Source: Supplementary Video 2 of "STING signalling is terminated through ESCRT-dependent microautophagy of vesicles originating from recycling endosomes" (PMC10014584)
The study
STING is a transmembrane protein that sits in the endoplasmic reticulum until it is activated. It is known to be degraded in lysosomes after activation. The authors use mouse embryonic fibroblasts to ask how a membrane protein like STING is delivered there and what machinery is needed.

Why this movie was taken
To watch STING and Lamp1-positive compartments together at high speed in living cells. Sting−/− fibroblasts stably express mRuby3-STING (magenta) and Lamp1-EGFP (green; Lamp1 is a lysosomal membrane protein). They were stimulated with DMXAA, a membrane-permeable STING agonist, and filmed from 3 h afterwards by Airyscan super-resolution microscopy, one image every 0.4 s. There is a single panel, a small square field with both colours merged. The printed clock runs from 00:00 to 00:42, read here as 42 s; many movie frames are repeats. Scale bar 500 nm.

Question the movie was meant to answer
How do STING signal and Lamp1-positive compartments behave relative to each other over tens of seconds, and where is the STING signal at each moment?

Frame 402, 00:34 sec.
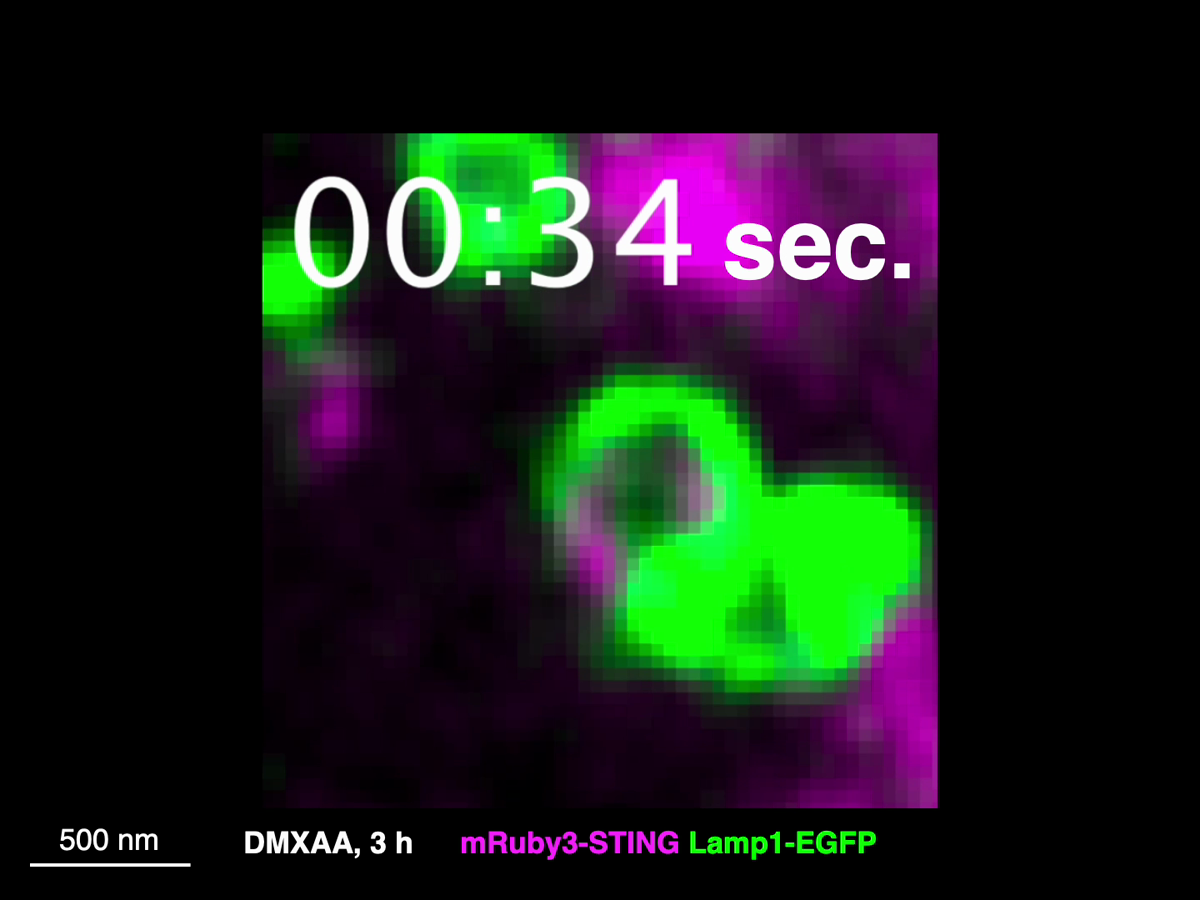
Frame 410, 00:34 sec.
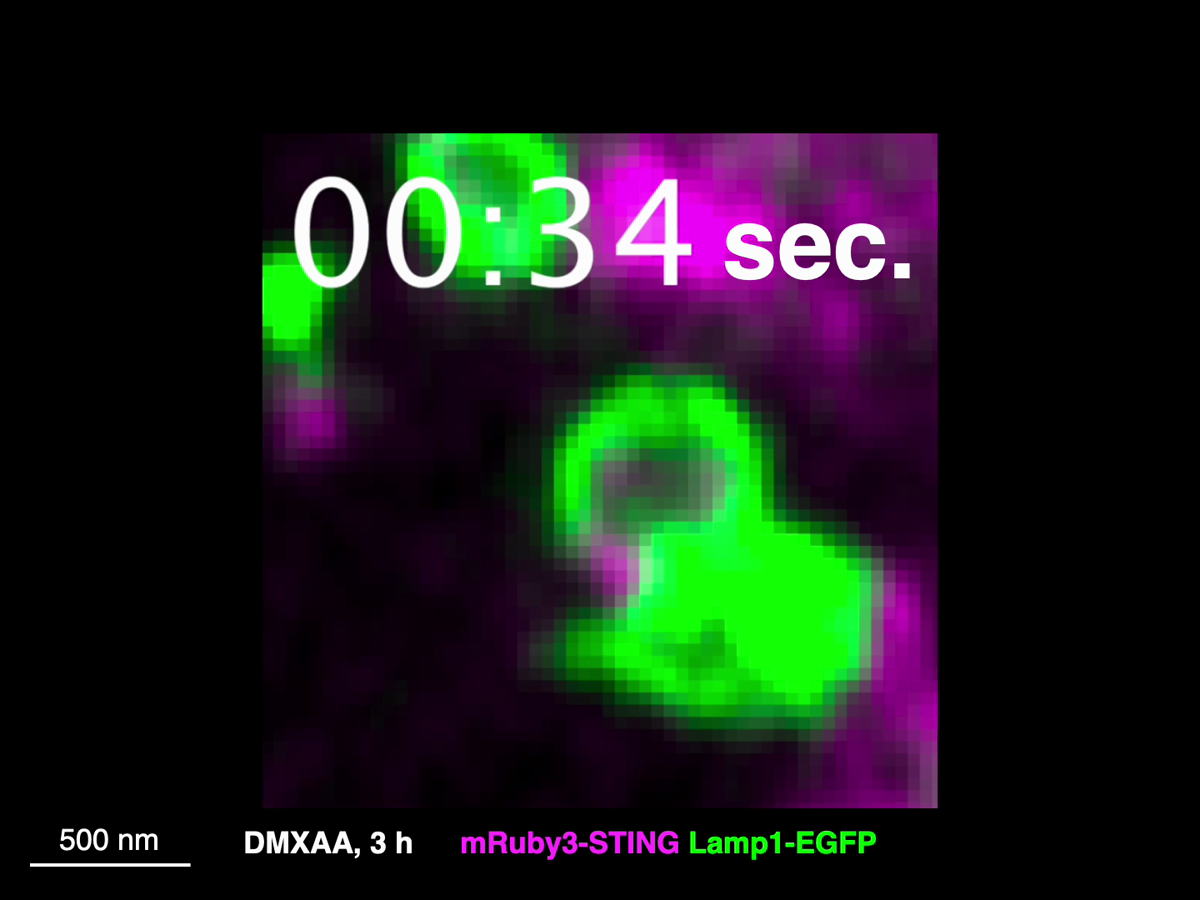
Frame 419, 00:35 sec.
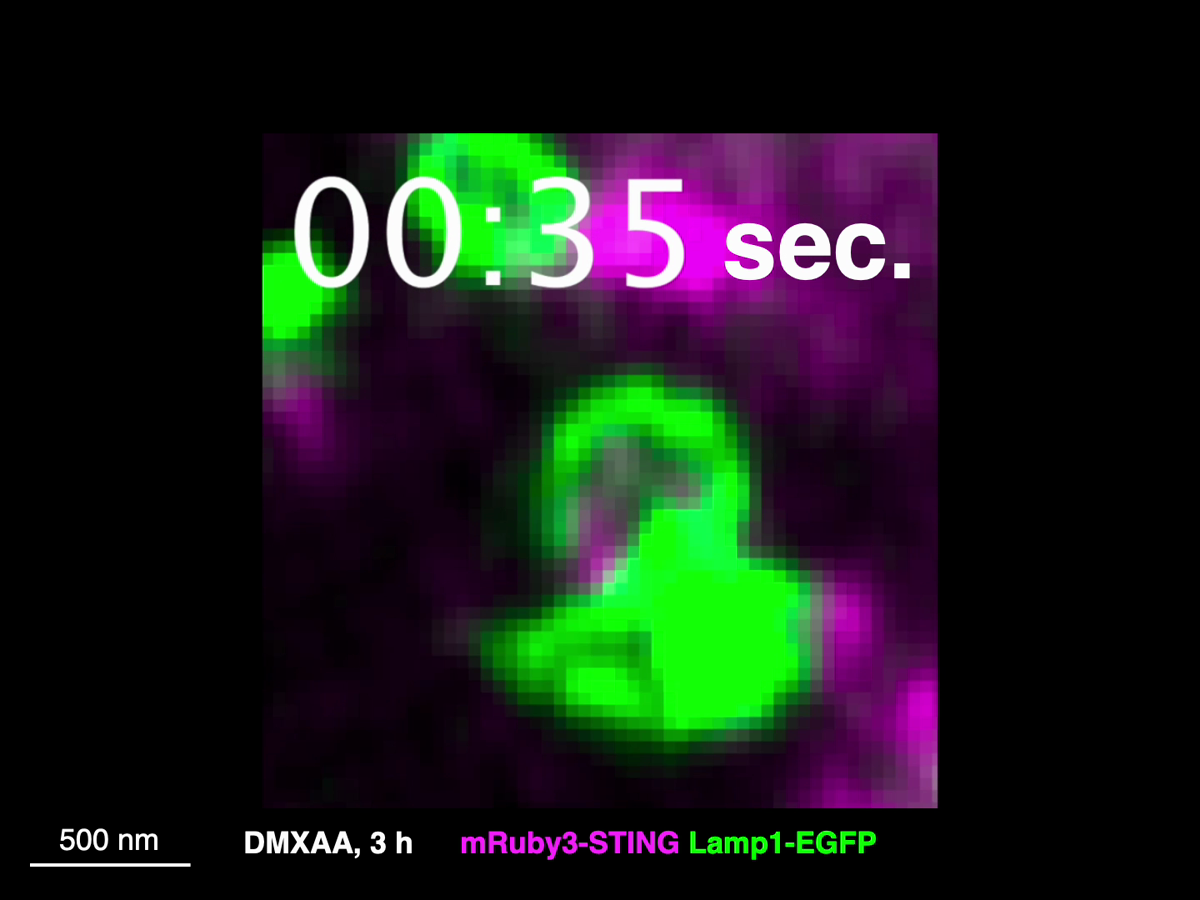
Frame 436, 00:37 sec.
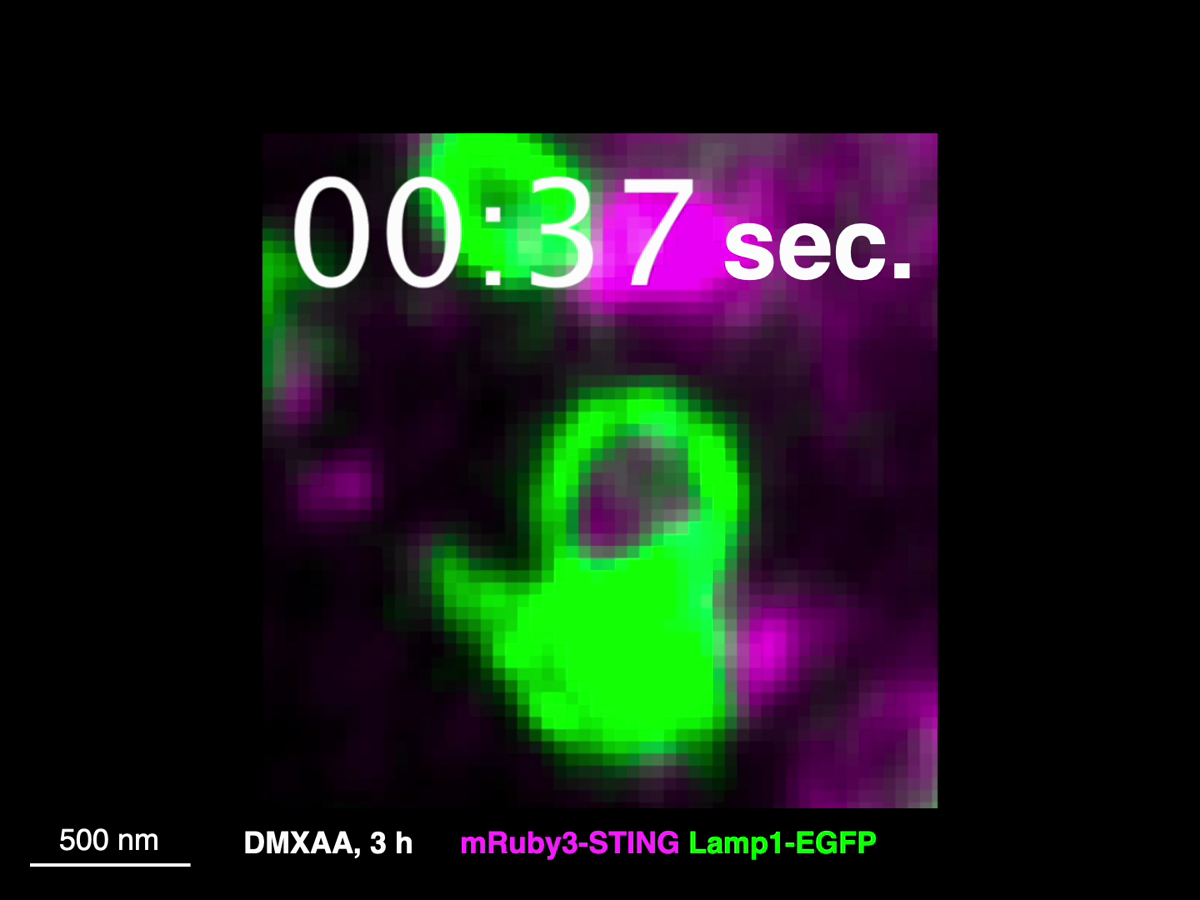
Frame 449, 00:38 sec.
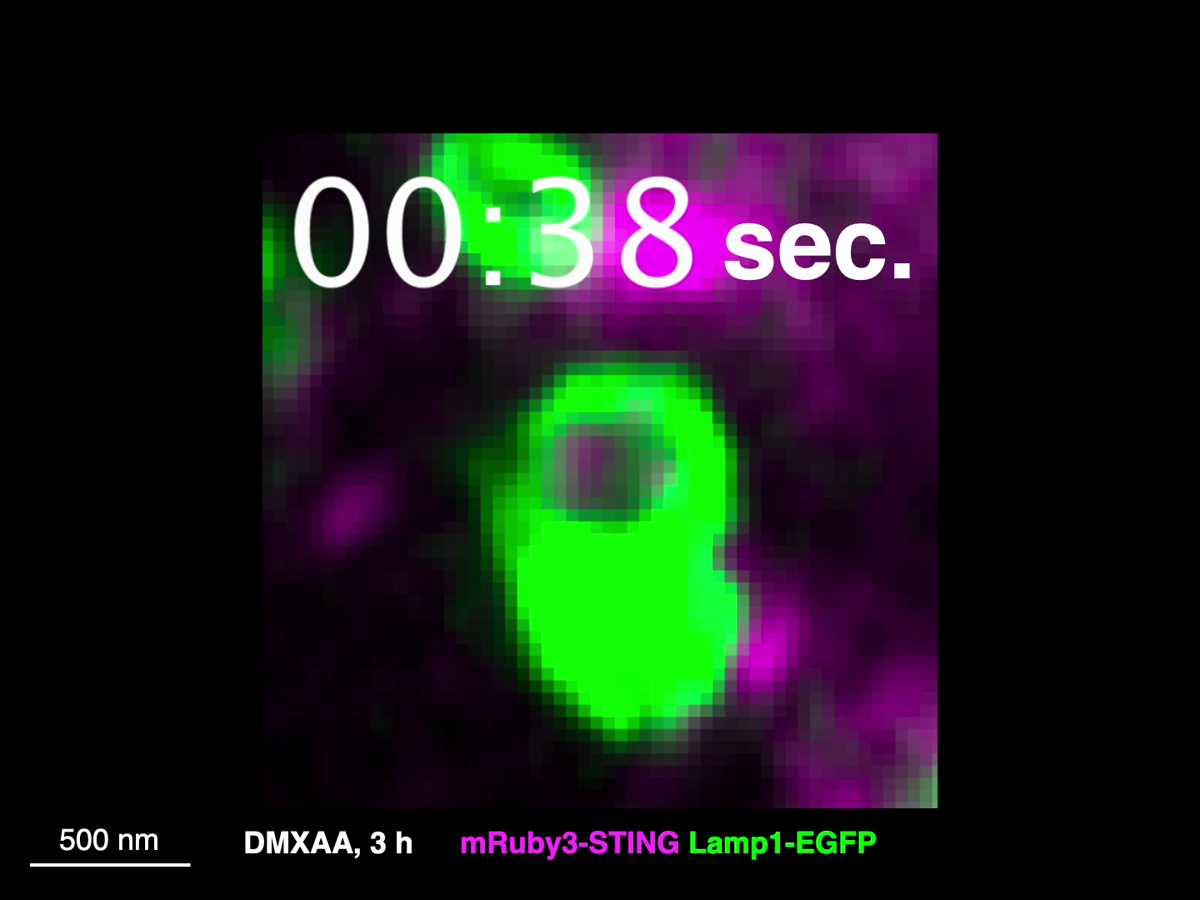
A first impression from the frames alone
The STING cap moves from an open pocket into the Lamp1 outline within about two seconds and is not seen to come out. Seen: at 34 s STING is a compact cap in a pocket open to the cytoplasm. By 35 s it is a dimmer streak on the lumenal side of a Lamp1 arm. By 36-37 s it is a patch inside a closed Lamp1 outline, with none left outside that side, and STING then shifts within the lumen to 42 s. Earlier apparent entries (3-4 s, 28 s) reversed within seconds while the gap stayed open; this one lasted to the end. Established: a freely mobile membrane protein delivered by fusion should spread around the rim rather than move inward as a patch. Inference: this could be direct uptake of an intact STING carrier, or of a clustered STING patch, by the lysosome's own membrane. It is one event in one optical plane, and part of the rim stays pale, so sealing is unproven.

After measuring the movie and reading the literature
STING cap disappears into a lysosome outline
In one event in one lysosome, a patch of the immune protein STING leaves a pale notch in the lysosome's rim over about three seconds while the inside brightens weakly and briefly; the authors already report this as direct uptake, but a second lysosome slides over the notch at the same moment, so complete entry is not shown.

Activated STING must reach the inside of lysosomes to be destroyed. The first reader saw a STING cap leave an open notch in a Lamp1 ring at 34-37 s and appear inside, and suggested direct uptake.

This is one event in one compartment and one plane. Whether the membrane sealed cannot be tested here: there is no z-stack, raw channel or electron microscopy of this compartment. One test that could be run, signal balance, came out against intact entry. Between 33.6 and 36.4 s the lumen gains about 39% of what the southwest-west rim loses. The gain largely fades after 39.6 s, and it is barely above a rise at 29 s that also faded. STING was in the lumen beforehand.

The disappearance itself is real. The movie holds 108 images at 0.4 s. The cap follows one Lamp1-pale sector for 36 s. Rim STING then falls to about a third by 37.2 s and does not recover. Signal outside the west rim drops to background.

The outline does not simply close. The second lysosome slides over the same sector in the same seconds: Lamp1 just outside rises from 46 to 216. Under saturated green the video clips STING below about 77 counts. Clipping is not the whole story, since the southwest sector lost about 70% of its STING while only 16% of its pixels were clipped. After 37.2 s, however, STING on that side cannot be judged. The paper's less saturated 38.4 s panel shows a bright STING spot at the junction.

Direct uptake of at least part of the cap remains the best reading (inference, about 0.55). Its support lies mainly in other cells: electron microscopy shows vesicle clusters within an extra membrane inside Lamp1 compartments, and ESCRT depletion leaves clusters at the surface. STING lodged between, above or below the two lysosomes (about 0.28) or turned out of plane (about 0.12) is not excluded.

The finding is in the source paper. The text says a STING chunk moved into the Lamp1 lumen without spreading along the membrane. Fig. 2b prints the sequence and Fig. 2c annotates and draws it, with earlier enclosures. Two more examples are in Extended Data Fig. 4. Neither of the two other movies carries Lamp1. The nearest outside paper agrees on ESCRT but proposes endosomal sorting.

What is added is a caution: the decisive seconds coincide with another lysosome covering the site.

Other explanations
1. The cap, or most of it, lies in the cleft between the two lysosomes or above or below them: about 0.28. For: covering and loss coincide; most lost signal is unaccounted for; the paper's less saturated 38.4 s panel shows a bright STING spot at the junction that is faint in the movie. Against: most rim loss precedes clipping, so masking alone cannot explain it; displacement in z can.

2. Rotation or focus change takes the pocket out of plane: about 0.12. For: the gap travels round the rim throughout, lumen rises come and go, and total in-plane STING falls. Against: the ring stays sharp.

3. Membrane fusion with spreading: about 0.04. For: total visible STING drops. Against: no visible rim-wide rise, but this test is weakened by clipping; TfnR-EGFP and CLEM data argue against it.

4. Bleaching or display rescaling: about 0.01. Against: neighbouring STING chunks stay bright to 42 s.

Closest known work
PMC10014584 (source, opened): same movie, event and conclusion. Left as new: only the measurements and the caution about covering and clipping.
PMC10267698 (opened, passages): nearest outside paper. ESCRT-dependent STING degradation, but through HRS and intralumenal vesicles of multivesicular bodies that then fuse with lysosomes; the passages read show no Lamp1 uptake event.
PMC9899276 (opened, passages): HGS/VPS37A/UBAP1 ESCRT complex at endosomes.
PMC9605868 (opened, passages): AP-1 sorts STING into clathrin-coated vesicles, an upstream step.
PMC12702679 (opened, passages): restates lysosomal microautophagy of STING; luciferase assay.
PMC12934144 (search result only): microautophagy review.

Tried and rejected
Two ring trackers locked onto the wrong place; their numbers are discarded and a check is the checked track. Red was rejected as a STING measure because it is floored under green; blue is better but still clipped. Separating this event from earlier 'reversals' by lumen brightness failed. The centroid shift was dropped as evidence for movement because loss of the outer signal alone would give it. My first idea that masking could explain the whole loss was narrowed: most rim loss comes before clipping.

